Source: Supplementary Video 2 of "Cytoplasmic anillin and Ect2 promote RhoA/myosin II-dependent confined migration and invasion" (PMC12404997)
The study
The authors let human tumour cells migrate through narrow microfluidic channels, gels and living tissue, and test what the cytokinesis proteins anillin and Ect2, which are mainly nuclear between divisions, do in migrating cells.

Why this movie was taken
It is one of four similar recordings that follow anillin and filamentous actin together in live cells. An HT-1080 fibrosarcoma cell expressing GFP-anillin and labelled with SPY650-FastAct meets a collagen I-coated PDMS channel; confining channels in this study are 10 µm wide, 3 µm high and 200 µm long, with serum as attractant at the far end. Confocal imaging; the same field is shown twice: left, GFP-anillin (green, labelled GFP-ANLN); right, actin (cyan). The channel runs vertically, its entrance near the bottom. Brightness was raised uniformly. The printed clock runs 00:00 to 00:40, with no unit shown, probably hours:minutes. Scale bar 10 µm.

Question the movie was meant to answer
Where are anillin and actin in the cell over time as it meets and moves into a confining channel, and how do their distributions compare?

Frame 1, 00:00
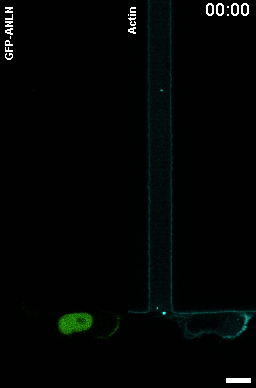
Anillin is a scaffold that, in dividing cells, binds F-actin, myosin II, septins and active RhoA to organise the contractile ring; its partner Ect2 activates RhoA (PMC3325936). Between divisions importins keep most of both proteins in the nucleus, away from the cortex. This experiment asks whether anillin also works at the cortex of a migrating interphase cell, where RhoA-driven actomyosin contraction can raise pressure and push the cell forward, and whether squeezing into a channel changes where it sits.

At this moment the fibrosarcoma cell body is still outside, lying along the wall beside the entrance, but a thin actin-containing extension has already reached the opening, where a very faint anillin haze marks cytoplasm just inside the mouth. Its nucleus is intact and full of GFP-anillin except for a dark patch, probably a nucleolus, so the cell is in interphase. Yet a small pool is already cortical: a faint anillin arc lines the pole farthest from the entrance, matching the place where cortical actin is strongest. Actin also outlines the rest of the cell more weakly, where anillin is barely detectable, so anillin marks only part of the actin cortex. If the cell goes on to enter, that pole will be its rear. The outlined channel walls are probably dye on the coated PDMS, not cell actin; small bright specks, two at the mouth and one far up the empty channel, may be dye aggregates too.

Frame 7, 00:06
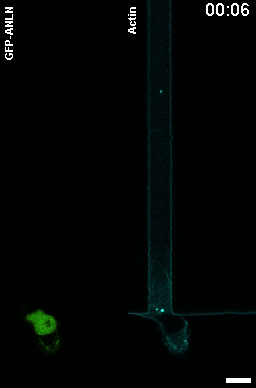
The cell has committed to the channel: its front is well inside, its rear is being pulled in behind, and the nucleus has reached the mouth. Actin, including thin fibres, is densest in roughly the first 15 µm of the channel, but a very faint haze of cytoplasmic anillin shows that the leading edge is already about 36 µm in, so a thin protrusion runs far ahead of the nucleus. The cell body has swung off the wall to trail behind the opening. The pole lined with anillin has indeed become the rear. As that end shortens, its smooth arc gives way to a patchy cup close behind the nucleus, where actin is also punctate with fine spikes, probably retraction fibres or folded cortex. This fits RhoA-driven contraction of the rear, though neither RhoA nor myosin is imaged here.

The nucleus first tapers toward the opening, then forms a lobe at it, so it is probably being pulled or pushed against the constriction. It still holds most of the anillin, with no obvious leak, so rear enrichment precedes nuclear entry. The front contains only this diffuse trace of anillin, with none detectable along its cortex.

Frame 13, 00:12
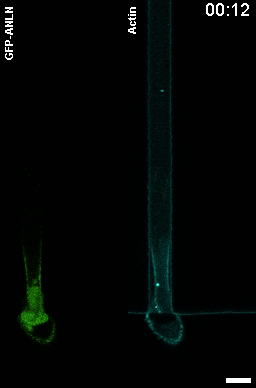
The nucleus has probably ruptured while squeezing into the channel, starting to release anillin to the cortex around it. Its leading lobe narrows and lengthens through the mouth, and by 00:10 a small, round, anillin-filled bleb caps its tip, as expected when the envelope herniates under pressure. By 00:12 that bleb has faded, and anillin, absent from the flanks two time points earlier, lines both sides of the cell for about 15 µm ahead of the nucleus. The nucleus itself has only begun to dim, by roughly 5-10%; its lobe inside the channel was already dimmer than the part outside before this, probably because the low channel flattens it. Fading of the bleb together with gain at the cortex points to a leak rather than bleaching, but no envelope marker is imaged.

The new anillin follows the cortical actin cables that have drawn inward from the channel walls, and it fades toward the front. Probably it escapes at the nuclear tip and binds the nearest actomyosin first. The rear cup persists without obvious brightening, perhaps because the nucleus still plugs the mouth. So front actin is no longer anillin-free everywhere, and confinement appears to add a second cortical pool.

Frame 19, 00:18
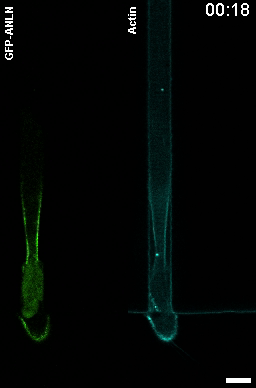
The nucleus now slips almost wholly into the channel, while anillin keeps moving from nucleus to cortex. The nuclear front advances about 10 µm, and the part outside the mouth shrinks to a small trailing tip. The rear pole moves only 1-2 µm, but the body there narrows and trails a thin actin fibre, probably a retraction fibre.

The main leak falls at the start of this interval: by 00:14 the part of the nucleus inside the channel loses more than a quarter of its anillin signal, while the flank signal more than doubles. It then dims more slowly, to about 60% of its 00:12 level, and shows no sign of reloading, as anillin comes to line the flanks for roughly 30 µm. Such a sudden, matched change supports a leak over gradual bleaching. The anillin follows the inward-bowed actin cables, brightest at the waist just ahead of the nucleus, where the cortex pulls off the walls; that shape suggests contractile tension.

The rear cup also becomes brighter and more continuous, especially as the nucleus clears the mouth, so released anillin may now reach it. However, rear actin concentrates too, so cortical compaction could contribute. Anillin remains faint and diffuse toward the front.

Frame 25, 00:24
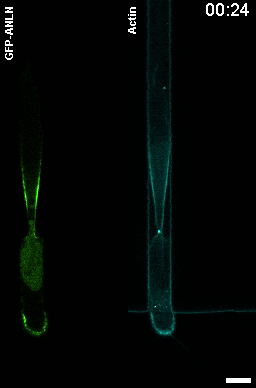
The cortex ahead of the nucleus tightens into a narrow neck, and the nucleus pushes a thin nose into it. The two actin cables, about 3-4 µm apart at the waist before, now almost meet at a bright actin spot. The anillin-filled nose extends several µm beyond the broad nuclear body, probably shaped by pulling from the cables, squeezing by the neck, or pressure from behind. The waist advances with the nucleus, so the cell, not the channel, sets this constriction.

The whole nucleus is now inside, having moved about 10 µm, though it slows as the neck tightens. The rear pole advances only 2-3 µm, so the cell body behind the nucleus lengthens.

Flank anillin also shifts forward, peaking on the diverging cables and weakening at the neck, where actin persists; anillin is therefore not simply copying F-actin. The nucleus dims little more, so net release has probably slowed. The rear cup nevertheless gains anillin, its bright parts rising by roughly 40% and the shoulder on one side becoming brightest, while actin along the same arc does not increase. Compaction of the rear cortex alone would concentrate both, so anillin is probably being recruited there, perhaps from the pool released by the nucleus.

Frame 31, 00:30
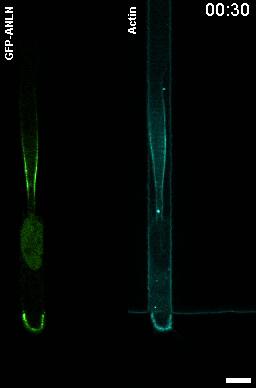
The nucleus keeps moving steadily, about 8 µm in this interval, but the neck now holds back its tip. The thin nose pinches and fades as the broad body catches up, leaving a blunt front, so its contents have probably been drawn back or partly emptied; the bright actin spot that lay behind the nose tip now sits just ahead of the nucleus. The neck stretches into a nearly parallel tube 2-3 µm wide, so the cell has to keep remodelling this constriction to let the nucleus through.

One side of the leading cortex peels more than 15 µm further from the wall, its actin cable now running as far as a stationary speck. That speck was in the channel before the cell arrived, so the cell did not build it as an adhesion, though the cortex could catch on it. The peeling fits contractile tension spreading forward, with weak anillin along the freed cable. The band of strongest flank anillin lengthens, and its middle moves forward about 8 µm, keeping pace with the nucleus.

The rear pole creeps forward about 1 µm as its cup narrows and its anillin becomes brighter and more continuous. Actin there does not rise overall, so continued anillin recruitment explains this better than compaction. Nuclear anillin shows no clear recovery, giving no sign of reimport.

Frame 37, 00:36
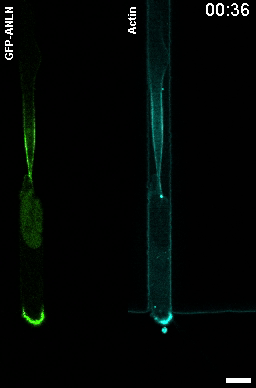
The rear cortex now retracts faster and abruptly gathers more anillin. The pole advances about 3 µm, mostly after 00:32, and between 00:32 and 00:34 the whole anillin arc brightens by more than half while nuclear anillin stays level, so this is a local change at the rear and not a brighter image. Actin rises in the same step, by less, and by 00:36 is strongest at the pole and on one side, whereas anillin stays bright along the whole arc, so recruitment probably adds to compaction. At 00:34 a small actin-rich, anillin-free body appears just behind the pole, along the former line of the retraction fibre, and moves slightly with it; it is perhaps a remnant of that fibre or a tethered membrane fragment.

Ahead, the parallel neck collapses until both cables meet at a point, which anillin now reaches. A faint cytoplasmic lobe pushes up beside it as the nucleus advances about 9 µm, its front notched next to the bright actin spot, probably deforming around the cable end.

Both flanks pull off the walls further forward, one of them beyond the stationary speck, while a bulge further ahead touches the wall again. The leading body narrows from about 6 to 4 µm, consistent with contraction, and the band of flank anillin moves forward at least as far as the nucleus. Nuclear anillin still does not recover.

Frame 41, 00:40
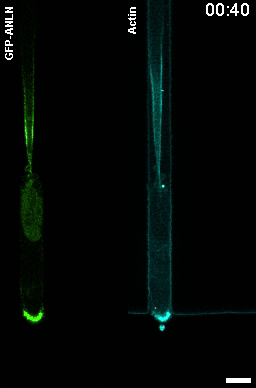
The rear almost stops again, while the cortex ahead of the nucleus closes further forward and buckles behind. The two cables, apart by about 3 µm at 00:36, now run together over several more µm ahead of the nucleus, and the freed leading body narrows to about 3 µm. Near the point where they first met, anillin throws out small loops by 00:38 that persist at 00:40, probably folded cortex or tiny blebs where cytoplasm is forced past the neck. The nucleus still advances, but only about 3 µm, a slower pace than before, and the actin cable now ends slightly to one side of the bright spot, perhaps after detaching from it.

Further forward, the last bulge touching one wall is pulled straight, consistent with tension along the leading cortex. Flank anillin stays strongest just ahead of the neck.

At the rear, the pole advances only about 1 µm as the anillin cup flattens into a short, thick crescent, and actin now spreads more evenly beneath it. Nuclear anillin holds level, neither falling further nor reloading. The cell therefore ends with strong anillin at both its rear pole and pre-nuclear flanks, while actin extends well beyond both.

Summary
Anillin binds F-actin, myosin II and RhoA, so its location marks cortex that may be primed to contract. At 00:00 most of the cell's anillin is nuclear, with a faint arc at the pole farthest from the channel. By 00:06 the front is about 36 µm inside and that pole is the rear. As the nucleus squeezes through the mouth its tip blebs (00:10), anillin appears on the flanks ahead of it (00:12) and the nucleus dims sharply (00:14), most simply because the envelope ruptured. By 00:24 the nucleus is fully inside, behind a self-made neck where the flanks have pulled off the walls. This neck travels forward with the nucleus, lengthens by 00:30 and closes almost to a point by 00:36-00:40. The rear lags, retracts fastest around 00:32-00:36, then nearly stops. Its anillin cup brightens gradually from 00:18, jumps at 00:34 and ends as a thick, bright crescent. Nuclear anillin falls to about half by 00:26 and never visibly recovers. RhoA, myosin and forces were not imaged, so active contraction is inferred from shape.

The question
Before entry, anillin is mainly nuclear with a weak cortical pool at the future rear (00:00). During entry it also lines the flanks ahead of the nucleus (00:12). Inside, it forms two separate cortical pools, a rear cup and pre-nuclear flanks (00:24-00:40), while the nucleus stays dimmer but filled. Actin overlaps both pools but extends further forward, persists at the neck where anillin is weak at 00:24, and does not rise at the rear while anillin does (00:18-00:30), so anillin does not simply copy F-actin. The movie answers the location question clearly for this cell, within one confocal plane. It answers only partly whether confinement causes the change, because there is no unconfined control or envelope marker. Bleaching is an unlikely cause of the nuclear loss, which is a step followed by a plateau while cortical signal grows, but flattening may add to the dimming. In a companion recording of another cell, front and rear anillin also build up while the nucleus stays bright, so a large leak may not be required.

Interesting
First, the compartment between nucleus and rear pole lengthens from about 18 µm (00:24) to 32 µm (00:40). If the nucleus plugs the channel, this favours pulling from ahead over pushing by rear pressure. Confidence in the lengthening is high, in the mechanism low, since cytoplasm may leak past. Laser-cutting the flank cables or the rear cortex, with cytoplasmic tracers, would separate these.

Second, the anillin-lined neck resembles a furrow that never divides the cell, and might either pull the nucleus or obstruct it. Confidence in the shape is high, in its function low. Myosin and RhoA reporters, anillin depletion and local optogenetic RhoA inhibition would test it.

Third, a bright actin spot waits at the channel mouth from 00:00, beside a smaller one that never moves, and travels close to the nuclear tip once the nucleus arrives (00:08 to 00:40). It could be centrosomal actin, a cable anchor linking nucleus to cortex, or a dye aggregate carried along, like the fixed specks elsewhere in the channel. Confidence is low. Co-imaging centrin and disrupting nesprin links would help.

